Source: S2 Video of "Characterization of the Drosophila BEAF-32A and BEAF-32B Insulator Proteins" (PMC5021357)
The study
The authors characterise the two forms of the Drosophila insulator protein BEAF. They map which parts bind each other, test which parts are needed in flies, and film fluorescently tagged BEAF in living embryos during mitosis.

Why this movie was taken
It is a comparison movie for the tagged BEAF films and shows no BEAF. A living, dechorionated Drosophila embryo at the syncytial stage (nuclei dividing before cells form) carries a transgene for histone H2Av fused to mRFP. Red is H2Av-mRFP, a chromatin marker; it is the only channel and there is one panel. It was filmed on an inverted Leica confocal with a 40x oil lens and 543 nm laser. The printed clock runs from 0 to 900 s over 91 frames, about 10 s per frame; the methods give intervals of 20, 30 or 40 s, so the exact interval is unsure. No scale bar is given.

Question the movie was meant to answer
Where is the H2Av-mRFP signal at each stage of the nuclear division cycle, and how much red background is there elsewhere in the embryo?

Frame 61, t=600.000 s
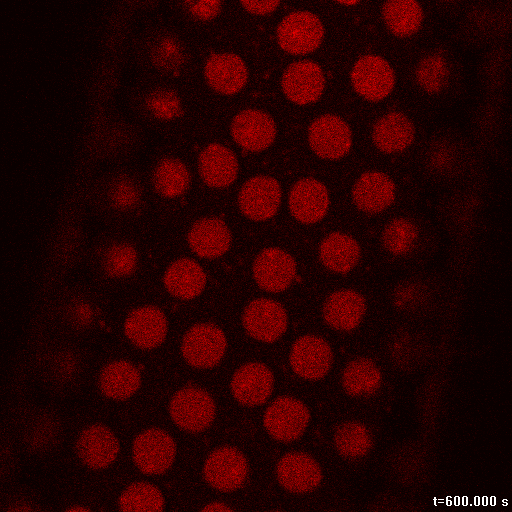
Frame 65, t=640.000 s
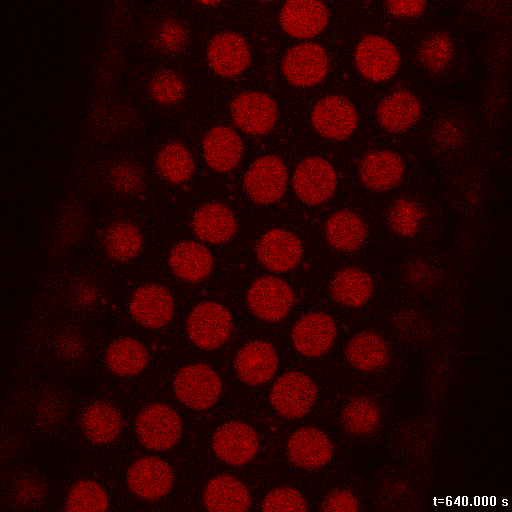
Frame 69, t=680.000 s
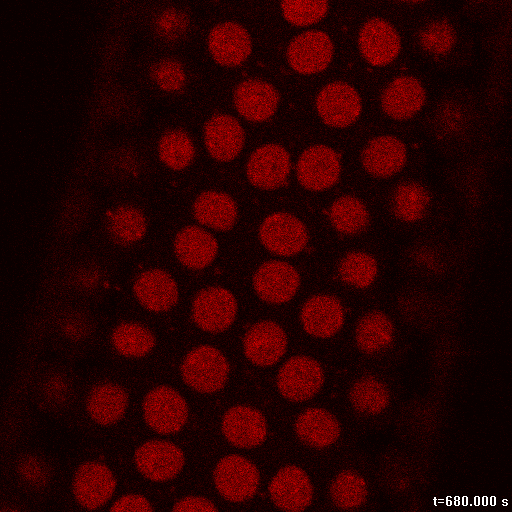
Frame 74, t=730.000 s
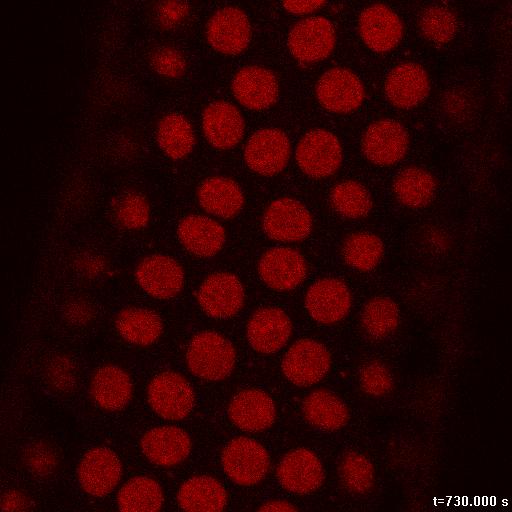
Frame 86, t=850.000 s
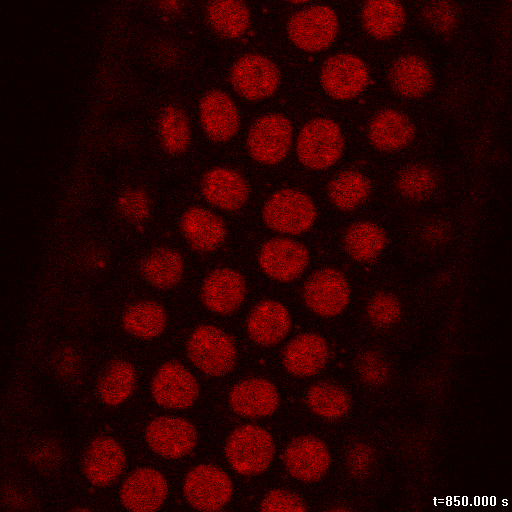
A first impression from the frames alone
Interphase nuclei are flattened toward their nearest neighbour without visibly touching. Seen: from about 600-680 s nuclei stop being round, and the oval axes do not look random. The stacked pair are both wide across the line joining them. The side-by-side pair become taller than wide, and one narrows and dents by 900 s. The oblique pair and a stacked pair nearer the earlier-dividing end look similarly flattened. A dark gap usually remains between partners. The notes treated these ovals as unrelated local forces or tilting. Inference: the nuclei may be squeezed through something unlabelled between them, such as centrosomal microtubule baskets, actin caps or furrow membrane, as the array shortens. If so, nuclear shape would report local crowding pressure.

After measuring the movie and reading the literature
Fly embryo nuclei flatten toward their nearest neighbours
Between divisions in the early fly embryo, nuclei sharing one cytoplasm become slightly oval, most with the short side facing the nearest nucleus, although a gap of about a quarter to a third of a nuclear width (median) lies between them.

No film here carries a centrosome, actin, microtubule or membrane label, so the cause of what follows is untested.

In the early fly embryo many nuclei share one cytoplasm. The first reader saw them turn oval, flat side toward the closest neighbour. I outlined the in-focus nuclei and compared each short axis with the direction of its nearest neighbour.

The observation holds. At frame 91, 26 of 29 central nuclei are flattened toward the neighbour, against 14 of 26 at frame 58. Alignment rises from 0.03 at frame 61 to 0.75 at frame 91, where 1 is perfect; a weak, threshold-dependent signal exists at frames 55-58. Round discs in the same places give none, and the brightest, largest and most central nuclei show it well. A median gap of 11-15 pixels remains. It is not universal: in 3 of 9 mutual pairs one member points elsewhere.

It repeats clearly in S1's second interphase (0.07 to 0.72), less in its first, and weakly in S6, where only 4 of 14 frames reach p<0.05. Three embryos are too few to generalise.

The interpretation is only partly supported. Shape fits local packing, with the second neighbour weak. Yet closeness predicts flattening significantly in only 4 of 8 frames, and the gap widens after frame 76 while flattening grows. The array no longer shortens then, and shape follows local strain poorly. The side-by-side pair moved apart and was aligned early; the stacked and oblique pairs aligned while approaching. Nuclear shape is therefore not a plain gauge of crowding pressure.

A serious rival is centrosome separation. In S1, long axes match later spindle axes in 5 of 6 frames, all before one mitosis. The main movie's first mitosis, measured from prophase, does not show it (0.13, p 0.38), and S6 had too few nuclei. One of two is not enough to claim prediction.

The source paper uses the film for histone location and background; the passages read, Fig 5 and S3 Fig report no shape measurement. The nearest paper opened, PMC11450824, shows crowded nuclei deforming after cells form. What is left as new is nearest-neighbour alignment before cells form, across a gap. Another opened paper argues forces between syncytial nuclei are mainly attractive, which cautions against a simple repulsion story.

Decisive next step: z-stacks with envelope, centrosome and actin labels, asking whether flattening precedes centrosome separation and survives acute microtubule or actin disruption.

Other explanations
1. Centrosome separation sets nuclear shape, neighbours steer centrosomes (about 0.35; may act with the first). Needed tests: centrosome label, and spindle prediction in several mitoses; the first cannot be run and the second came out 1 of 2. For: S1, one mitosis, n=16-23: long axis matches the later spindle axis, 0.43-0.58 (p 0.001-0.006) in 5 of 6 frames; 0.28 (p 0.09) at frame 30, the last before condensation. Spindles lie across the neighbour line (0.33-0.49, p 0.0003-0.03). Against: main movie's first mitosis 0.12-0.13 (p 0.38-0.42, n=17, nuclei already in prophase; spindle across neighbour line 0.31, p 0.05-0.06); S6 had too few nuclei. Where long axis and neighbour rule disagree (n=7-14) the long axis was closer in 5 of 6 S1 frames, unsupported by a significance test, and near zero in the main movie. 2. Tilted ellipsoids or off-centre cuts (about 0.1): bright, large, central nuclei show the effect best, but no z-stack exists. 3. Segmentation or blur (about 0.01): round discs give none. 4. Common strain or scan drift (about 0.02): common direction 0.03 at frame 91; it remains in S6. 5. Shape left from telophase (about 0.02): axes at frames 40-52 do not predict frame 91 (0.10-0.14, p 0.12-0.17, n=20-21); frame 64 does (0.61, n=26); a check. Two close pairs were nevertheless already aligned at frame 46.

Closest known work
Nearest opened: PMC11450824 (passages): crowded nuclei deform to match cell shape in the cellularised fly germband, dependent on Rho kinase. Same: crowded nuclei change planar shape. Different: cells are closed and the tissue intercalates; passages read do not test nearest-neighbour direction. PMC8641897 (passages): forces between syncytial nuclei, mostly attractive with added short-range repulsion; nuclei are particles, no shape in what was read. It favours attraction, which counts against a simple repulsion story. PMC10911390 (passages): short-range aster repulsion in explants, no nuclear shape in what was read. PMC3069073 (passages): syncytial prophase centrosome separation against nuclear elasticity, no neighbour geometry. Search abstracts only: PMC12063663, PMC7538155, PMC10791920. Left as new: the nearest-neighbour alignment of nuclear shape before cells form, its growth through interphase and its persistence across a gap. Ten abstract searches found no report; known papers outside the open collection were not checked.

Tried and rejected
Common image direction, drift and local strain as the cause. Segmentation, blur and threshold. Focus, within single-plane limits. Shape inherited from telophase. Instantaneous gap as sole control. Spindle prediction in the main movie failed; S6 had too few nuclei. Not testable here: the mitosis after the main movie's second interphase and S1's second interphase, which lie beyond the films; z-shape; labels; drugs. Checks crashed and were rerun as 28 and 38. No tool calls remained when the report was revised.

